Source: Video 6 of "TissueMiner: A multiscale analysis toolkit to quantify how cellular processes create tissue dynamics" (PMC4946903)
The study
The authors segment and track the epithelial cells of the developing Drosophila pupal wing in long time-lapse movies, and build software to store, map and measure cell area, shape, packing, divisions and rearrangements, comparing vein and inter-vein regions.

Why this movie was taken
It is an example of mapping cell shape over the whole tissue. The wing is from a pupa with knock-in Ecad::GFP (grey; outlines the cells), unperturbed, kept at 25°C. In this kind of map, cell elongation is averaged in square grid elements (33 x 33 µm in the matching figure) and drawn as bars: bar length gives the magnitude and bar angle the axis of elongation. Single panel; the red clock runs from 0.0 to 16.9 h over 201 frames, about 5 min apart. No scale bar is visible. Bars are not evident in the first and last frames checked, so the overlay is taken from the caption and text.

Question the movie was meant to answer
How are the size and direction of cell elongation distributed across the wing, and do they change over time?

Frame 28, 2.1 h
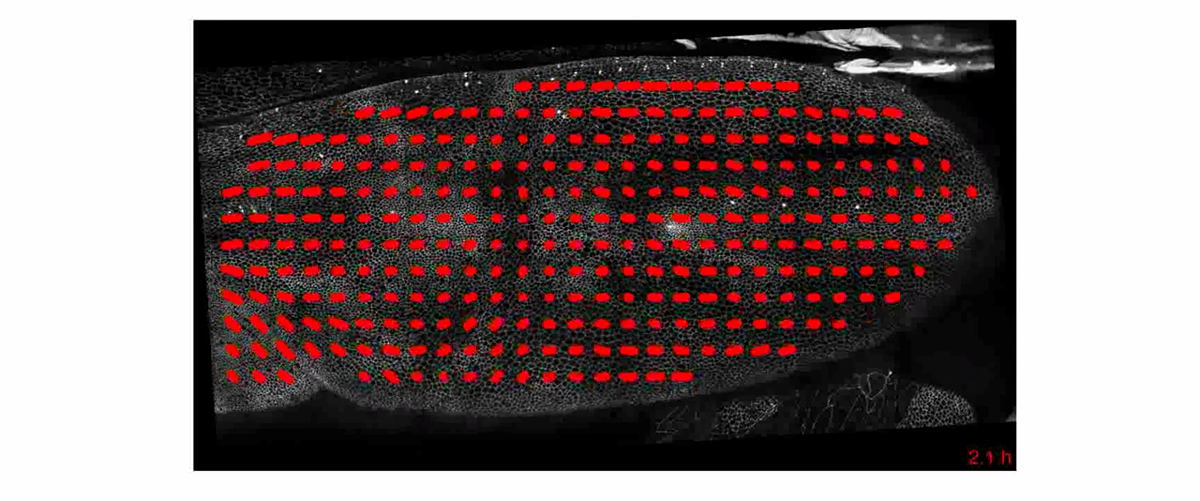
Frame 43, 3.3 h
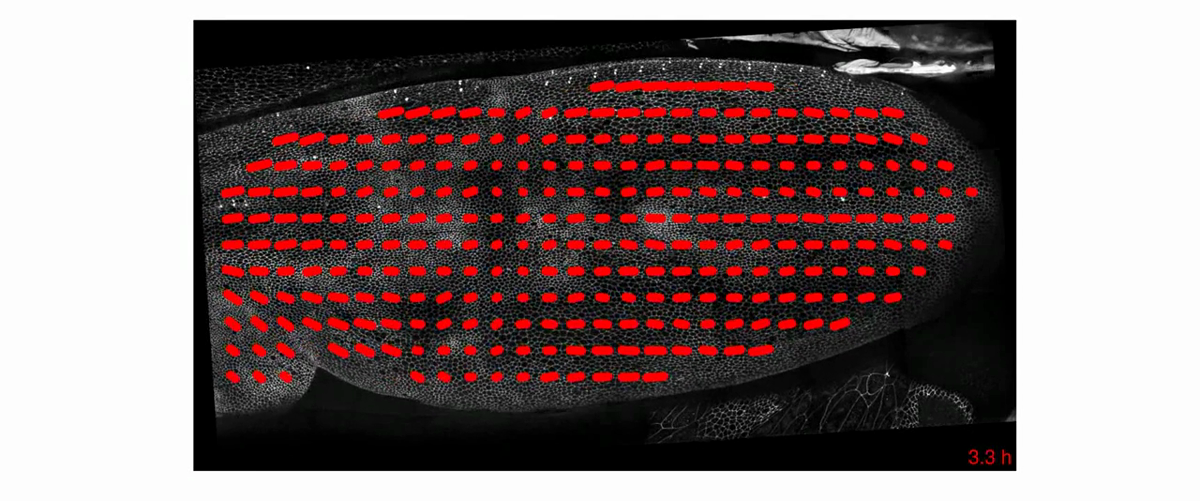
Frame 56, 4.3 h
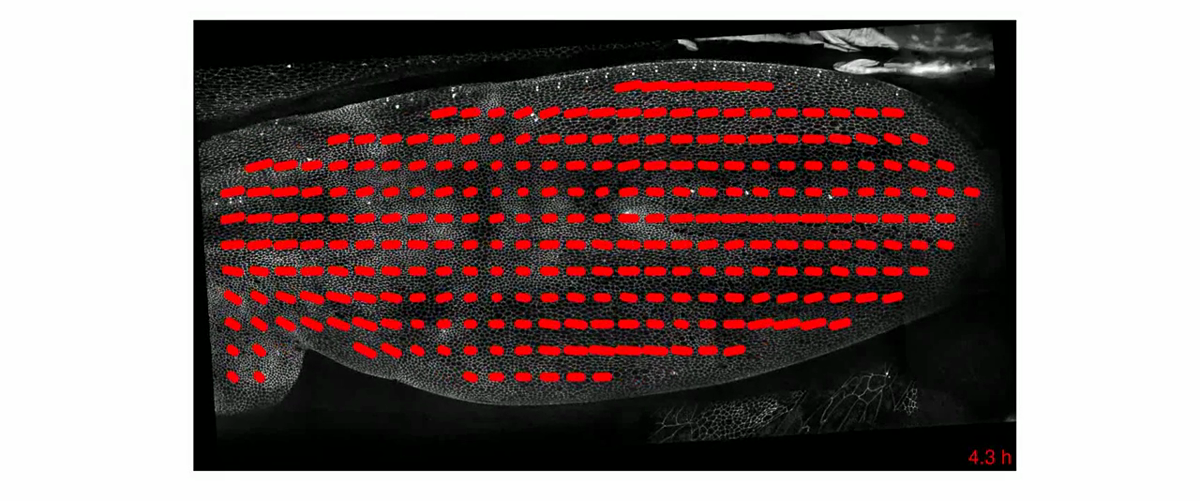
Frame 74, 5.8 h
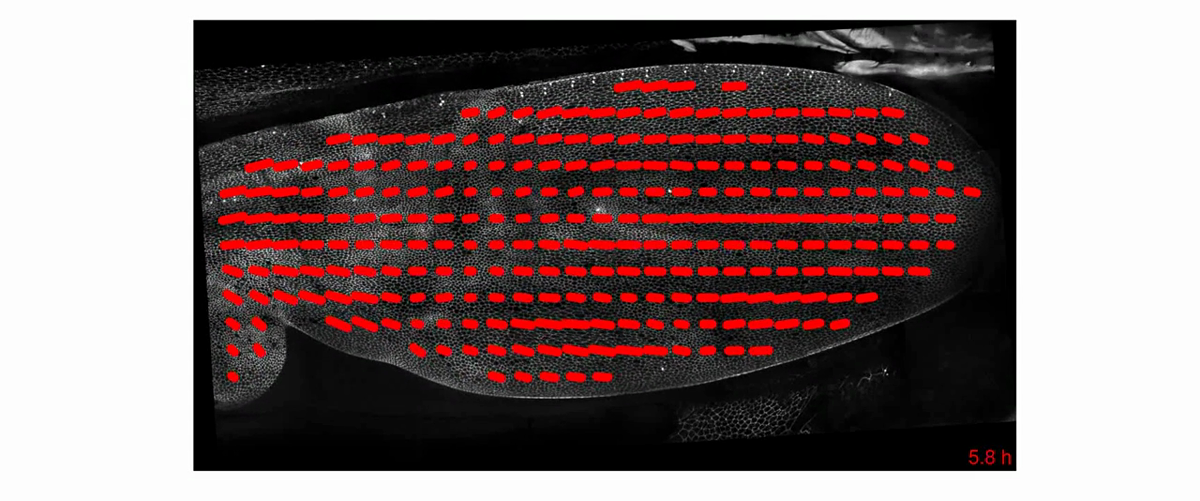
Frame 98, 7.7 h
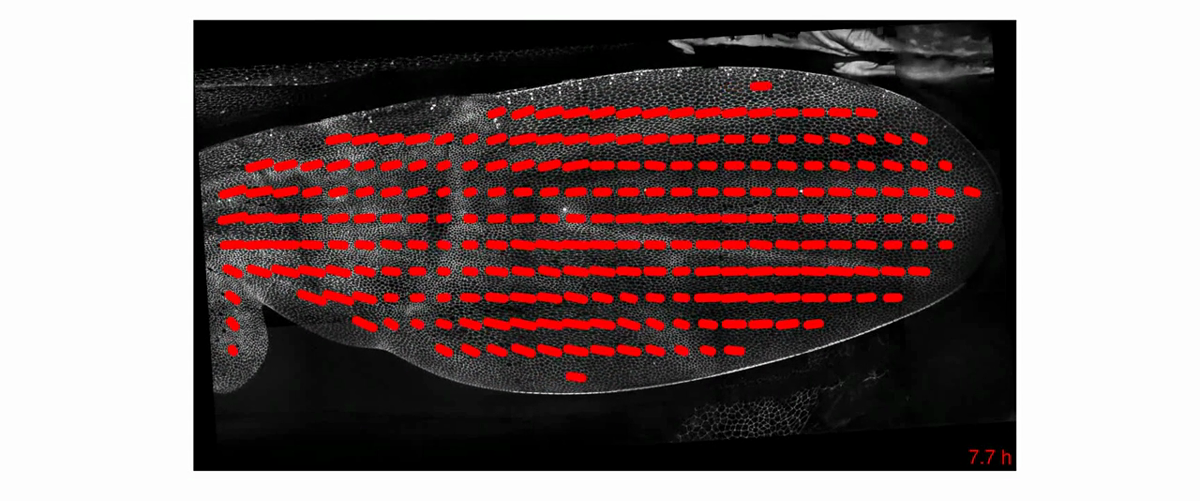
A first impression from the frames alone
Hinge cells elongate proximal-distally while the hinge itself shortens along that axis. Seen: bars in the central proximal hinge lengthen from about 1 h and by 5-10 h form nearly continuous proximal-distal rows. Over the same hours the hinge tissue in view shortens and apices become smaller. Transport alone does not easily explain this, because tissue entering these squares comes from the more weakly elongated distal hinge. Known: isotropic apical contraction shrinks area without adding elongation, and shortening along one axis should by itself reduce elongation along it. Inference: cells and tissue deform in opposite directions. Either strong anterior-posterior narrowing outweighs the shortening, or neighbour exchange or oriented division shortens the hinge proximal-distally while cells are stretched. The notes treat the hinge mainly as a shrinking puller and do not explain its own cell stretch.

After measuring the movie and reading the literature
Hinge cells stretch as hinge narrows, shortens
In one developing fly wing, hinge cells stretch along the wing's length while most of the hinge measured gets shorter, which is less of a contradiction than it looks because for about the first seven hours the hinge narrows across the wing at least as fast.

The hinge of the pupal fly wing contracts while it pulls on the blade. The first reader saw its cells stretch along the proximal-distal (PD) axis as the hinge shortens along that axis, and inferred that cells and tissue deform in opposite directions. The decisive test, splitting shear on tracked cells, could not be run from these overlays, so the cellular cause below is inference, from one wing.

The stretch is seen. In fixed squares the PD bar component rises from 4.4 px at frame 3 to 15.0 at frame 87. Fused bars exaggerate the continuous rows. It also rises in 3 of 3 patches that move with the tissue, and Video 5's colour code, which does not depend on bar length, agrees. Import of elongated cells is therefore unlikely.

The shortening is seen in 2 of 3 patches, to x0.80-0.85 and x0.70-0.71 of starting PD length by frame 90; the most proximal patch does not shorten, but it reaches the image edge. All three narrow across the anterior-posterior (AP) axis to x0.64-0.68. Pure shear, the part expected to stretch cells, is positive in 3 of 3 patches in both tracking runs: +0.24 (edge caveat), +0.11 to +0.13, and only +0.02 to +0.04 nearest the weak band. Video 2 stripes give the same signs. Over this window cells and tissue do not shear in opposite directions. Later the distal patch does turn negative in both runs, with poorer tracking, so the reader may be right there.

AP narrowing sets the sign but not the whole amount. On a rough calibration it covers about half the gain in the middle patch and a minority in the distal one. AP-oriented neighbour exchange is the likely remainder: exchange bars are AP-oriented in all three patches to frame 90, and blade cells are reported to behave this way. Against this, exchange bars are also AP-oriented where no remainder is needed, weak in the middle patch, and not a measure of shear. My tracking also gave near-zero shear in a local blade patch where the published blade average is positive, and my segmentation failed its control.

The source decomposes shear only in blade, veins and interveins, but maps hinge elongation and local shear; Figs 3 and 4 were not opened. PMC10843330 reports the hinge decomposition in four wild-type wings, and PMC4574473 plots and models it; I read legends and a table, not curves. The proposed check is thus published for the whole hinge. Only a possible difference within the hinge remains, weakly supported.

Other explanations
1. Cells and tissue shear in opposite directions (first reader). For: PD length falls in 2 of 3 patches; H2 shear becomes negative by frame 120-150 in both runs while bars stay long. Against: positive shear in 3 of 3 patches at frames 60-90. 15% for frames 12-90; for H2 after about frame 105 it may hold, but tracking is poorer there.
2. Already elongated cells carried into the squares. Against: 3 of 3 co-moving patches rise. 5%.
3. Overlay artefact. Bar fusion exaggerates continuity, but Video 5 rises independently of bar length. Under 5% for the whole effect.
4. Oriented division. Video 10 bars in H0-H2 lean weakly PD in most time bins. By the source's sign convention PD divisions contribute PD tissue shear, so they would not create the excess; but cell counts are small and bars are not shear. 10%.
5. Tilt or folding out of plane changing projected shape. Not tested; the late hinge is creased. 10-15%, mostly late.

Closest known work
Nearest: PMC10843330 (passages opened). Figure 1 figure supplement 3 gives accumulated PD shear split into cell elongation and rearrangement for the hinge, wt n = 4 plus three PCP mutants. Same: the reader's proposed check, on a tracked hinge region. Differs: one region for the whole hinge. Legend read, curves not seen.

PMC4574473 (passages opened). Figure 10 figure supplement 2 plots hinge tissue shear, cell elongation and topological change, measured and modelled; Table 1 fits hinge lambda_xx of -0.04 to -0.05 per h in three WT wings, i.e. AP-biased exchange. Differs: hinge average. Legend and table read, curves not seen.

PMC7617321 (passages opened): distal blade, Ft-Ds against hinge contraction; not hinge stretch.

Left as new: only a possible proximal-to-distal difference inside the hinge, untested at cell level.

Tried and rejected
Watershed segmentation: failed its positive control, finding no blade elongation when the paper plots its peak. It is not used; for the record it gives PD elongation of 0.04-0.11 to frame 45 in H0-H1 but values falling to zero or negative later (H2 -0.06, H0 -0.02 at frame 90), against the bars and Video 5.

PIV: the first run used the Video 2 red channel, blank inside stripes; the Video 10 repeat with bars masked agrees to frame 90. Neither run has a clean positive control: the single local blade patch shows shear near zero at frame 90 (-0.008/-0.000), while the paper's whole-blade average is positive. H0 runs into the image edge. Results after about frame 105 are not relied on.

Repeated or identical frames: none. Bar readings saturate.

